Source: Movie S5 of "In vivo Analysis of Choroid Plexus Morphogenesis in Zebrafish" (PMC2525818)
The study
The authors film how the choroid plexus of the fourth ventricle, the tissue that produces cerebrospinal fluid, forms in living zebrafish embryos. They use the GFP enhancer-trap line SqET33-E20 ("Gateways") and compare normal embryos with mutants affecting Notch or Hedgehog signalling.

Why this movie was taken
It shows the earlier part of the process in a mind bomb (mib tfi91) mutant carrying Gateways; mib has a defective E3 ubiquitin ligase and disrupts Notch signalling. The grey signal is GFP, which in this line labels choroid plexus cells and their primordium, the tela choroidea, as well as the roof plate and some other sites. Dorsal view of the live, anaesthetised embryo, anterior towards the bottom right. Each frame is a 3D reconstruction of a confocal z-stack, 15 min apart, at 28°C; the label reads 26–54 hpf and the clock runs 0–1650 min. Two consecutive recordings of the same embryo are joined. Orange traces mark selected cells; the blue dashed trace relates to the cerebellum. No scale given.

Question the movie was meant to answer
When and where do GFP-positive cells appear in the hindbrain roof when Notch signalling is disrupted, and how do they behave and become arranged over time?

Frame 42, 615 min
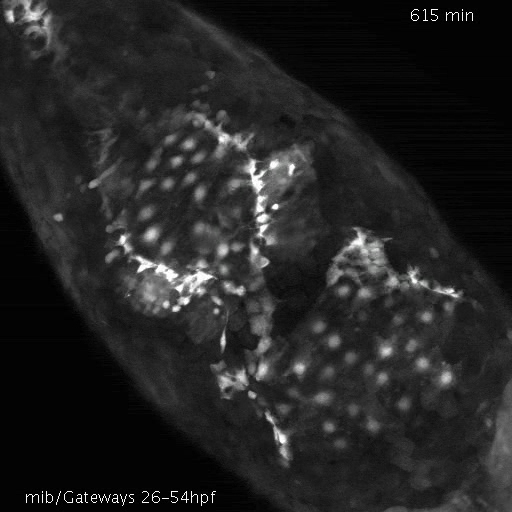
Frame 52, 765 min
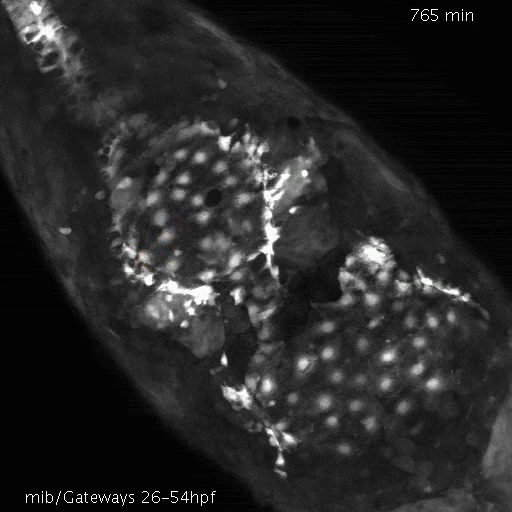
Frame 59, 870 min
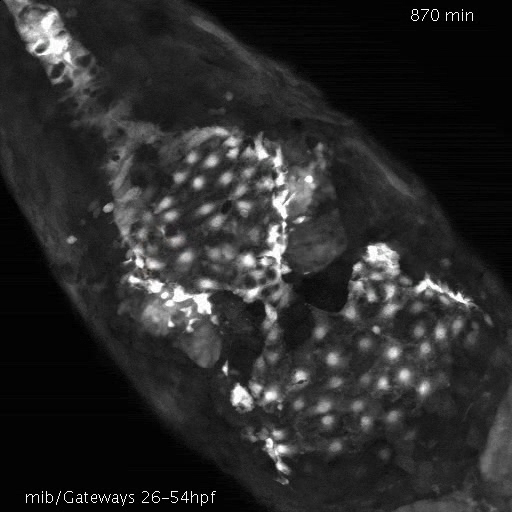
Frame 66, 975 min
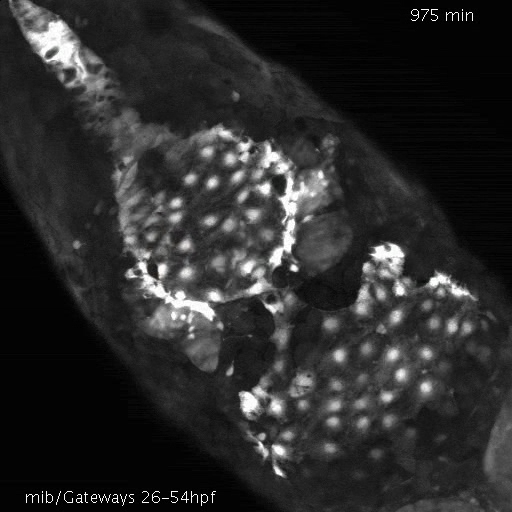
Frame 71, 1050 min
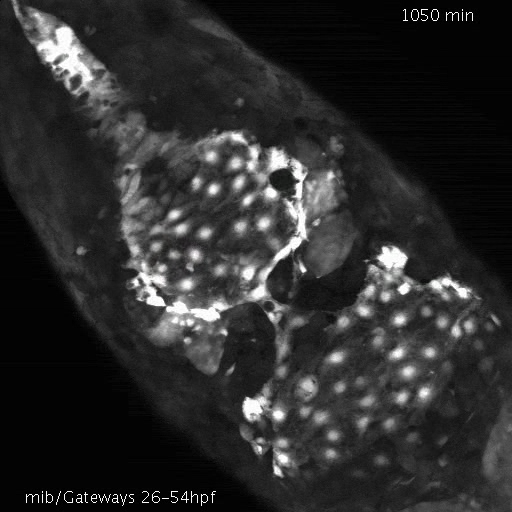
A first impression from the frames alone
Two lateral GFP-negative lobes meet at the midline and cut one roof field into two. Seen: a sharply bounded dark lobe lies beside the strand on the longer-border side by about 555 min. Its counterpart on the other side is clear by about 750-795 min. Both enlarge, the several-cell-wide strand between them thins from about 1110 min, and only fine threads remain by about 1515 min. Known: loss of mib makes neural progenitors differentiate too early. Inference: the roof may first connect across this level and then be pinched off by GFP-negative tissue (neurons or neuroepithelium) closing from both sides, rather than failing to form there. Alternatives are GFP being switched off in place, or roof cells withdrawing under tension. The lobes appear at different times, which suggests two local events, though a tilted view could contribute.

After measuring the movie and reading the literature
Mutant brain roof loses its last midline bridge
In one Notch-pathway mutant fish embryo, a narrow midline bridge of glowing roof cells joins the front and back halves of the hindbrain roof for several hours, then thins, becomes holed and parts, completing the dark belt the authors had already reported; what breaks it was not tested.

What cannot be settled comes first. With GFP alone, projected views and no neuronal, membrane or ventricle marker, neither the content of the gap nor the cause of the break can be tested. The sequence was seen in one embryo; the only other mib movie starts after it.

The authors already report a "black belt" of GFP-negative cells forming across the roof in mind bomb mutants (Fig. 5B, E, H). The first reader proposed that the roof first joins across this level and is then pinched through from both sides.

A join exists. By frames 38-44 a strand links the sheets. The distance across it falls from 30 px at frame 44 to 15 at frame 65, recovers to 18-24 at frames 68-77, and reaches zero at frame 92 or 98 depending on threshold. Threads remain. But only this strand was joined: the right-hand dark region is present from frame 1.

The lobes do not simply meet. The left grows and merges with lateral tissue; the right is smaller at frames 77-83 than at 62 and partly regains signal. Small holes appear at the strand's rear end at frames 56-64; one enlarges by eye and joins the right region by frame 89, though its thresholded area fluctuates.

The left region is as bright as lateral brain, favouring tissue. The right is darker until about frame 78, which would also fit fluid. My texture test failed its control. Sharp edges and diverging streaks favour displacement over GFP loss in place. The sheets approach one another in frames 42-85, against a simple pull-apart during thinning; but in frames 86-111, when the bridge parts, their speeds are equal, so tension at the final break is not excluded. Tracks are few.

Near-duplicate frames lie at 38-40 and 84-85, with a jump at 37-38, where the reader placed the onset. The later sequence does not depend on it.

The other mib embryo has the complete belt; small holes in its sheet do not open a gap. Three of three wild-type movies and one of one smu movie lack a complete belt, although wild type at 48 hpf has two small lateral notches, so the side gaps may exaggerate a normal feature (inference).

The nearest outside result is in chick, where Notch blockade breaches the ventricular wall; a shared mechanism is untested. What remains new is the order of events in one embryo. Interest is modest.

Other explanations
1. Roof cells retract or the strand tears under tension, exposing fluid or deeper tissue: 30%. For: final threads, diverging edges, dark right region. Against a simple pull-apart during thinning: in frames 42-85 the posterior sheet near the gap moves anteriorly about 1.2 px/frame, the anterior sheet 0.5-0.7, so they approach. But at the final break this argument fails: in frames 86-111 the speeds are equal (0.78 and 0.82). Only 6-11 tracks per near-gap group, links not hand-checked. Local tension was not tested.
2. GFP switched off in place: 10%. Against: sharp edges, diverging streaks, rising GFP in the sheets. Not excluded cell by cell.
3. Death of strand cells: 7%. For: bright round fragments near the strand at frames 32-45, and a hollowing cell in the anterior sheet whose hole closes. Against: the authors report no fragmented cells in mib; no wave of fragments seen at the final break.
4. View change, tilt or joined recordings: 3%. May shift the apparent onset at frame 38; cannot easily give a sequence over 50 later frames.

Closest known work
PMC2525818 (source, opened): reports the same belt as "forming across the ventricle"; left as new is only the order of events in this embryo: bridge present, thinned, holed, parted. 
PMC5945229 (opened, keyword passages), nearest outside paper: in chick, Notch blockade weakens apical junctions, breaches the ventricular wall and lets ectopic neuronal masses protrude into the lumen. Same: Notch loss and a broken ventricular lining. Differs: columnar spinal cord neuroepithelium, not squamous hindbrain roof; a shared mechanism is untested here. 
PMC2528000 (opened, keyword passages): DAPT from 50 hpf enlarges the zebrafish choroid plexus, still a monolayer; no splitting in those passages. 
PMC6395062 (opened, keyword passage): formation of the normal squamous roof; cites Delta-Notch at the roof-plate interface; no mutant splitting in that passage. 
PMC6138348, PMC2195453, PMC4454137: search listings only, not opened.

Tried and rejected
Texture-persistence test for cells in the lobes: failed its control, empty background correlated up to 1.0. Lobe areas after frame 74: left merges with lateral tissue, right compartments merge and split. Central-hole area: not monotonic, so growth rests on inspection. "Two matching lobes closing in": rejected, the right is early and later shrinks. Bleaching and display fading: rejected. Perforation in S6: small dark holes at frames 1-16 do not open a gap, so this counts against the holes alone being enough. Holes in S4's midline cannot be judged because it is clipped at the gain viewed.

